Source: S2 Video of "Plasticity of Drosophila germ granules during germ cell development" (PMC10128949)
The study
The authors film and stain germ granules (membraneless assemblies of RNA and protein) in pole cells, the germ cell progenitors at the posterior of the Drosophila embryo, to follow the granules and their mRNAs during embryogenesis.

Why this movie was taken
To follow differently coloured germ granules in one living cell. The germ granule protein Oskar (Osk) is tagged at its endogenous gene with Dendra2, which changes from green to red on 405 nm light. A small region of one pole cell was photoconverted for 1 s before filming. Green: unconverted Osk-Dendra2; magenta: photoconverted Osk-Dendra2. Tagged Osk also occurs in nuclear puncta, not labelled here. The embryo is at nuclear cycle 14, with no other treatment stated. Single panel: a confocal maximum projection of a 1 µm region of the cell, one z-series every 20 s, from 00:00 to 05:20 (minutes:seconds, printed). Yellow arrows mark the granules of interest. No scale bar is seen in the supplied frames.

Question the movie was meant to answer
How do the granules marked by arrows behave relative to each other, and what happens to the two colours over time?

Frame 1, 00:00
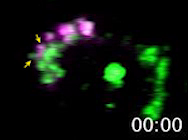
The subject is one pole cell, a germline progenitor at the posterior of a nuclear cycle 14 fly embryo. Its germ granules are membraneless condensates in which Oskar, with other proteins such as Vasa, is known to concentrate maternal mRNAs, including *nanos*, that specify and maintain germ cell fate. Here the granules lie as an arc of packed clumps on both sides of a large Osk-poor space, probably the nucleus. The large round Osk body inside that space is probably one of the nuclear puncta, though a projection without a nuclear marker cannot prove it.

Photoconversion has given Osk molecules a record of where they started. Converted Osk is concentrated in granules along one stretch of the arc. The clumps next to them are mostly unconverted but already carry some converted Osk, clearly more than the far side, where almost none is detected. The pulse therefore probably converted part of the Osk in many granules, strongly in some and weakly in their neighbours, so overlap at this point is not evidence of mixing.

The arrows mark a converted granule, about three-fifths converted by displayed signal, and a small, faint, less converted one just outside it, close but still distinguishable. If they touch, the labels can show whether they fuse and blend, as liquid droplets would, dock while keeping their own Osk, exchange Osk slowly, or part again.

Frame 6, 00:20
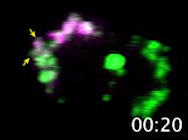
The granules shuffle past and against one another within 20 s, yet their Osk stays largely where the pulse labelled it. The converted granules close up into a nearly continuous chain, the unconverted clumps beside them regroup, and the far-side strand develops a gap. Granules therefore change neighbours faster than their Osk visibly redistributes: converted Osk has not spread to the round body or the far side. The movement is probably driven by cytoplasmic flow or cytoskeletal forces, though z-shifts in this thin slice could also make granules appear or vanish.

The two arrowed granules stay together, and the small unconverted one now seems to abut the converted granule and the clump beneath. Each remains distinguishable, so this looks like contact rather than coalescence, though projection could exaggerate closeness.

The round body, its attached bud and a nearby small punctum shift together toward the converted stretch. Such shared motion fits inclusions carried in one compartment and modestly supports their being nuclear.

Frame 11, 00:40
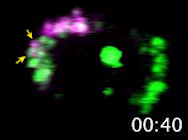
The arrowed granules stay in contact without having merged evenly. After another 20 s, the small converted granule still caps the less converted one, and each is still recognisable by its own Osk. Where they meet, a patch holding both forms in near-equal amounts has brightened somewhat in both. It was already mixed at 00:20, so partial conversion, projection or a focus change explains it as well as exchange does. In early embryos only about 44% of granule Osk is mobile, while the rest stays in the granule (PMC6191285), so incomplete blending after 40 s cannot tell docking from an early stage of fusion.

Around them the cluster keeps rearranging. Largely unconverted granules now sit between the pair and the converted chain, and the clump beneath resolves into separate granules. Close packing therefore has not committed these granules to fusing.

The round body's bud now joins it broadly as a pointed tail, which could be the start of coalescence or just a change in viewing angle. The body and the lower punctum move the same way again, but the far-side granules partly share this shift, so some of it may be whole-cell drift, which weakens the argument for a nuclear location.

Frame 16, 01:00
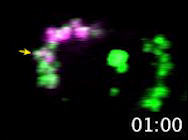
The arrowed granules have drawn into one compact assembly, now marked by a single arrow, but their Osk has not blended evenly. Pale patches containing both forms lie toward the cell's outer side, while a patch rich in converted Osk lies on the inner side. A liquid droplet that had fused and mixed should look uniform, so the granules more likely remain docked, or have merged with little internal mixing. Because they have rearranged, I cannot match each patch confidently to its original granule, and overlap in projection could still mimic mixing.

Nearby, a mostly unconverted granule bridges the assembly and the converted chain, whose granules separate slightly. Converted Osk remains local despite this reshuffling.

The round body's tail is again a distinct rounded lobe joined by a neck, so the possible coalescence at 00:40 has not gone to completion. The body, lower punctum and both granule arms shift the same way, so drift explains most of this motion and it says little about nuclear location.

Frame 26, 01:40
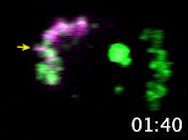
The arrowed assembly first looks blended, then uneven again. At 01:20 it is a single bright bar in which converted and unconverted Osk peak together in nearly equal amounts, as expected if the granules had fused and mixed, or if they lay over one another. By 01:40 a thin converted-rich end projects toward the cell's outer side and grades inward into a part carrying both forms, which touches a mostly unconverted granule. The unevenness means that complete mixing is not established. It does not show the original pair separating, because the unconverted piece may be a neighbour that moved in and the assembly may have turned or shifted in z. Docking, or fusion with slow internal mixing, both remain possible.

Neighbouring granules change contacts too. The far-side strand closes its gap by 01:20, then separates into different clumps by 01:40, still unconverted. Touching is evidently brief there and does not commit them to fusing.

The round body's lobe swings partway around its edge without being absorbed. It now sits closer in, so slow coalescence or a rotated view both remain possible.

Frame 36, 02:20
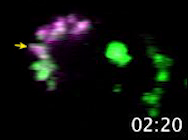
The arrowed assembly is again uneven rather than blended. By 02:20 it is a wedge, with a thin rim carrying both forms over a more converted patch and another patch carrying both forms linking it to the cluster below. All these parts contain both forms, and the differences between them are moderate. After more than two minutes of repeated contact, that fits docking or a merged body with slow internal mixing better than rapid liquid fusion. The small, mostly unconverted granule on the inner side becomes distinct at 02:00 and is gone by 02:20; it may have rejoined a neighbour or left the slice.

The granule bridging the assembly to the converted chain has also gone, leaving a narrow gap, while the chain splits into clumps and then crowds together again. Such regrouping makes attachments look labile. The far side thins and breaks up, probably partly through z-movement, without visibly gaining converted Osk.

The round body's lobe now joins it more broadly. Because a similar broadening reversed after 00:40, this does not yet establish coalescence.

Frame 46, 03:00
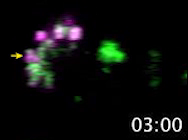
The arrowed assembly still shows some internal difference at 03:00, with a cap carrying both forms over a more converted body. A similar gradient across an unrelated granule in the chain suggests that a slight offset between the two colours exaggerates it. The body now sits directly against the largely unconverted cluster and differs from it clearly. That argues against rapid Osk exchange between those two, but says little about the arrowed pair. The cluster itself now looks more converted, from roughly a third of its displayed signal at the start to about two-fifths. Slow local exchange could produce this, as could partly converted granules moving in or overlapping.

The converted chain is just as labile. It swings against the assembly by 02:40, then resolves into discrete rounded granules by 03:00: one rich in converted Osk, two carrying both forms. Dim, mostly unconverted granules appear between them and the assembly. Crowding therefore did not make the chain's Osk uniform.

The far-side strand fades to remnants, probably by leaving the slice. The round body becomes irregular while its lobe stays attached. A small punctum now lies close beneath it; if this is the earlier lower punctum, it has moved independently of the body, though a new one entering focus is possible.

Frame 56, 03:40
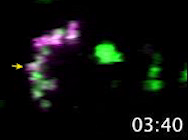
The arrowed assembly has become one compact granule carrying both forms. At 03:20 it stands nearly free of the cluster, and its converted and unconverted Osk peak at the same point. Its apparent paler cap is no stronger than a colour offset would give. At 03:40 it lies against a pale neighbour, its converted signal is weaker, and the two forms, still peaking together, are about equal. This fits fusion with at least partial mixing, and it no longer looks like two granules docked side by side. A granule that was partly converted from the start, or two stacked below the resolution of the image, would look the same. The bright granule directly beneath remains mostly unconverted, so rapid transfer to it is not evident.

The cluster below stretches into a string of recognisable granules, as expected if those granules are docked rather than fused. The converted chain closes up again, yet a less converted granule stays distinct on its outer edge.

Far-side granules reappear brightly and still unconverted, supporting the earlier reading that they had left the slice rather than dissolved. The round body keeps its pointed lobe, while the punctum beneath it fades and probably moves away, making simple co-drift less likely for that pair.

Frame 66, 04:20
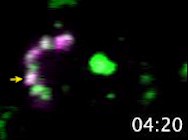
The arrowed granule stays compact and keeps both forms, and its converted signal strengthens again, so the weaker signal at 03:40 probably reflected rotation or focus more than converted Osk leaving. It is small at 04:00 and brighter at 04:20. At both times the two forms peak together and the converted share is just over half, between the shares of the two granules first marked by arrows. That fits a fused granule with mixed contents, though its history cannot be traced through every 20 s step. The bright granule beneath is still mostly unconverted despite staying next to it for at least 40 s, so simple contact does not equalise Osk quickly.

The converted chain loosens into several granules at 04:00, then regroups as an arc. There, a rounded granule carrying both forms sits against a converted-rich one, and a mostly unconverted granule separates the arc from the arrowed granule. Faint converted signal inside the arc and below the cluster could be slow release or out-of-focus granules.

The round body's lobe stays broadly joined but unabsorbed. A punctum is again visible beneath it, so the earlier fading may have been focus loss. Most structures shift the same way, probably from drift of the cell.

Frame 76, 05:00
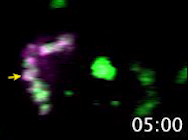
The arrowed granule keeps both forms together while its neighbours rearrange. At 04:40 it is a compact granule projecting outward, and by 05:00 it is broader, with both forms still peaking at the same place and converted Osk slightly in excess. The broadening probably comes from a granule carrying both forms moving alongside or over it. No separate converted and unconverted halves can be resolved within its main peak, so the granule itself gives no sign of docking without mixing, although it is too small to exclude fine internal structure.

The cluster beneath stretches into a string of granules, still mostly unconverted but with paler patches and a faintly converted lower tip. Slow Osk exchange could produce this, as could partly converted granules entering the slice. The converted chain likewise lines up at 04:40, then regroups into a bar whose ends and middle still differ in Osk.

The far-side strand returns to focus by 04:40. Five minutes after the pulse it is still almost wholly unconverted, with at most a trace rise in converted signal at the edge of detection, and the round body shows no rise. Converted Osk is therefore not redistributing strongly across the cell, although the haze inside the arc leaves local release possible. The body's lobe changes outline but is still not absorbed.

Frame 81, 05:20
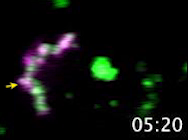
The arrowed granule ends the movie as one body carrying both forms, with converted Osk slightly in excess and the two forms peaking together. It projects toward the cell's outer side and lies against a bright granule that is still mostly unconverted. That neighbour is not shown to be the original partner, so the contrast between them says that this contact has not equalised, not that the arrowed pair failed to blend. Fusion with partial or complete mixing fits the arrowed granule at least as well as lasting docking, but projection and uncertain identities leave both possible.

Elsewhere, granules have become more alike without becoming the same. The cluster beneath, now a narrow string, has risen from about a third to over two-fifths converted, while the converted chain has not risen. The spread of converted share across the photoconverted side has fallen by about 40% since 00:00. Slow local exchange or fusion could cause this, as could overlap and intermixing. The chain still resolves into two converted-rich granules joined by a less converted one. Converted haze inside the arc weakens, favouring out-of-focus granules over accumulating released Osk.

The far-side granules regroup and stay almost wholly unconverted, as does the round body. The body's lobe is again set off by a notch, so its earlier broad joining was not completed coalescence.

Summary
In this pole cell, Osk-rich germ granules crowd along both sides of an Osk-poor space, probably the nucleus. Germ granules are known to concentrate maternal mRNAs needed for germ cell development. The pulse labelled Osk strongly in one stretch of granules at 00:00 and weakly in their neighbours. Granules changed neighbours within 20 s, probably through cytoplasmic flow or cytoskeletal forces, helped in appearance by cell drift and z-shifts. The two arrowed granules abutted by 00:20 and formed one assembly by 01:00. It looked even at 01:20, was uneven from 01:40 to 03:00, and from 03:20 to 05:20 was a compact granule in which both Osk forms peaked together. On the photoconverted side, the least converted granules gained converted share and the spread between granules fell by about 40%. Far-side granules stayed almost wholly unconverted and the round Osk body showed no rise. Osk thus moved mainly with its granules, with gradual local evening-out and little redistribution across the cell.

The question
The arrowed granules come together (00:00–00:40), are marked as one from 01:00, and end as one granule carrying both forms. Its converted share, just over half, lies between those of the two starting granules (roughly three-fifths and two-fifths). Fusion with at least partial mixing over minutes is the simplest reading, and the companion movies are captioned as showing fusion and exchange of contents. It is not proof: the granules already carried both forms at 00:00, the partner was faint, neighbours came and went, and the granule is too small to resolve internally. Rapid, complete mixing is not evident, given the unevenness at 01:00, 01:40 and 02:20. Lasting docking is not excluded. Earlier work did not detect fusion of cytoplasmic germ granules (PMC6191285).

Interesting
1. The round body keeps an attached lobe for over five minutes, broadly joined at 02:20 but notched at 05:20. If nuclear, it could be slow fusion, incomplete budding or two adhering puncta. Nuclear Osk granules are known to fuse in cultured cells, though not detectably in pole cells (PMC6191285). Persistence is clear; mechanism is not. Full-volume imaging with a nuclear envelope marker, plus photoconversion of the lobe alone, would test this.

2. Neighbouring granules become more alike, while the far side gains at most a trace of converted Osk. In early embryos about 44% of granule Osk exchanges within tens of seconds and the rest is held (PMC6191285), so exchange of a mobile pool beside a stable one could explain gradual evening-out. Moderately sure of the trend, less of the cause, since overlap, focus and bleaching contribute. Photobleaching single granules and quantifying both forms in whole cells, with bleaching controls, would measure exchange.

3. The granules often form a narrow string along the inner space, especially at 05:20, while swapping neighbours. They may be held near the nuclear envelope or on microtubules; as pole cells form, dynein is known to carry germ granules along astral microtubules to centrosomes (PMC6986870). This is a guess, since crowding could suffice. Filming with envelope and microtubule markers, then acutely disrupting microtubules or dynein, would test it.

